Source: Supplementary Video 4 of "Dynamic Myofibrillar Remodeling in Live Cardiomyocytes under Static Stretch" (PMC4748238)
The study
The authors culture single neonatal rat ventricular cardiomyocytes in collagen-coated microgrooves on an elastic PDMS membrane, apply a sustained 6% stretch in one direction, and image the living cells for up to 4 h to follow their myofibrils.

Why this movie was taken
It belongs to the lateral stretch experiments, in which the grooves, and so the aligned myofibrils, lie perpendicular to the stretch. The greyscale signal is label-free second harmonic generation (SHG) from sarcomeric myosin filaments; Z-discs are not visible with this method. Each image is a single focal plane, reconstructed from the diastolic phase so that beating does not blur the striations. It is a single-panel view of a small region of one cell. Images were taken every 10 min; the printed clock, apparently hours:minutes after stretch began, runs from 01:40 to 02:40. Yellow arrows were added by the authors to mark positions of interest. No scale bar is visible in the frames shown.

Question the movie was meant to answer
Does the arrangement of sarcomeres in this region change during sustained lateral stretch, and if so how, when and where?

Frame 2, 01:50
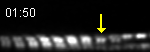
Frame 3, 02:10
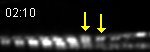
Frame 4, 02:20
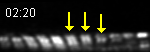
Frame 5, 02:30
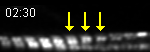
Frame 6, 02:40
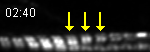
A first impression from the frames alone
The lower row of A-bands extends one sarcomere at a time along the existing bundle. Seen: at 01:50 only a very shallow dip marks off a faint lower part at the first arrow. By 02:30 separate lower A-bands lie beneath the first and middle arrows and the third is notched; by 02:40 all three have a lower part and the next joined sarcomere is still continuous. The A-bands match one for one along the axis, so nothing is visibly inserted in series. Inference: either the bundle unzips lengthwise from the branch, each released lateral link loading the next, or new lower sarcomeres are added in sequence with the older myofibril as template. Both give a stepwise order, but splitting should conserve summed signal per sarcomere and templated addition should raise it. A lateral change within tens of minutes, directed along a myofibril that lies perpendicular to the stretch, is the main event here.

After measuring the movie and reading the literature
A heart-muscle strand's fork creeps along its bundle
In one stretched newborn rat heart cell, a fork between two muscle strands appeared to move back by about two contractile units in an hour, an event the authors had already published as a strand splitting lengthwise.

What cannot be settled comes first. No neighbouring focal plane, unstretched movie or Z-disc marker is available, so cause and mechanism are untested here. The one available test between splitting and new assembly, summed myosin signal, is inconclusive.

The movie shows one laterally stretched neonatal rat heart cell, with a bundle that is single on the left and forked on the right. The claim was that the lower strand extends backward one sarcomere at a time beneath three arrowed A-bands. It holds for two of the three. The lower strand already exists on the right at 1:40. A gap appears at the first arrowed band from 1:50. Under the middle arrow it appears at 2:20 and is clear at 2:30. The third band shows only a faint notch, no stronger than flicker in bands far from the fork. The fork tip moves about two sarcomeres in an hour at three different thresholds, but with a reversal at 2:20 and most of the advance by 2:30. The bundle widens by 34-39% at the first two arrows and by 3% or less at the outermost bands measured. Uniform drift or scaling would not do that.

The simplest account is that joined myofibrils part from a branch that was already there. I give it about even odds. Raw signal at the opening bands rises only 2-5%, which first suggested that material was merely shared out. That support fails: with every frame cut to a common ceiling, those bands rise like the rest. Striation contrast on the left also falls as the fork widens, and a published panel apparently missing from the movie shows a different lower strand. A slight focus change or rotation exposing a second myofibril therefore stays a serious rival, and new assembly is not excluded. That each released link loads the next is speculation.

The event is not new. The paper names this movie as myofibrillar splitting, and Figure 5B shows the same cell with a split at positions 1 and 2. It reports splitting in 6 of 11 laterally stretched cells and addition in 0 of 10 unstretched cells. None of the 4 other movies shows the same fork advance. Static electron microscopy shows branching sarcomeres, Goldspink's model has splits that propagate, and a zipper has been proposed in Drosophila.

What is left as new is small: measurements of fork position and width in one cell, and the finding that the authors' leftmost arrow is not resolved from background. The event is a published one, and its mechanism cannot be told from this movie.

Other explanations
1. Slight focus change, tilt or rotation exposing a second myofibril already present: about 0.3. For: focus proxies change with time; double lobes flicker in far-left bands; the lower strand near x=128 fades at 2:20 and returns; Fig 5B's 130-min panel, apparently absent from the movie, shows the lower-right strand bright and displaced. Against: ordered opening and widening local to the fork; the authors state that planes at +/-2 um were stored to exclude this, but none is shown in the files I opened.
2. Stepwise templated addition of lower sarcomeres: about 0.17. For: total rises at x=100 (1.22x) and x=114 (1.31x), and clipped sums rise at the opening bands too. Against: x=18, 31 and 142 rise 1.15-1.34x with no new row, so much of the rise may be gain or focus; x=128 falls to 0.85x, so gain is not uniform either.
3. Display, compression or pure drift: about 0.03. Background noise is 1-2 grey levels.

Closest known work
Nearest: PMC4748238 (source, opened): same cell, event and reading; new here are only the fork-tip, width and signal measurements and the doubt about the third arrow.
PMC7381600 (opened): 3D EM, branching sarcomeres by splitting or filament transfer, cardiac muscle included; static.
PMC12239948 (opened): Drosophila larval muscle, proposes zipper-like progression of Y-shaped stacks under tension leading to in-series division; here the strands stay side by side.
PMC10928493 (opened): sets out Goldspink's propagating longitudinal split and says it is not rigorously tested; skeletal muscle.
PMC11383985 (opened): C. elegans branching and splitting rises with activity; counts, not one fork followed.

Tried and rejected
Signal conservation as evidence for splitting: dropped, because it vanishes when frames share a common ceiling. Two-Gaussian fits: unstable where lobes merge, with the lower centre at its bound, so neither areas nor separations are used. A ridge-following dip found nothing at the third arrow in any frame and nothing at the middle arrow before 2:30. Upper-lower column correlation is best within about 3 px of zero, but peaks are not all matched, so one-for-one matching is only approximate. Dip maps for Videos 1 and 3 were noisy. Fig. 5B pixels were not available to the script.

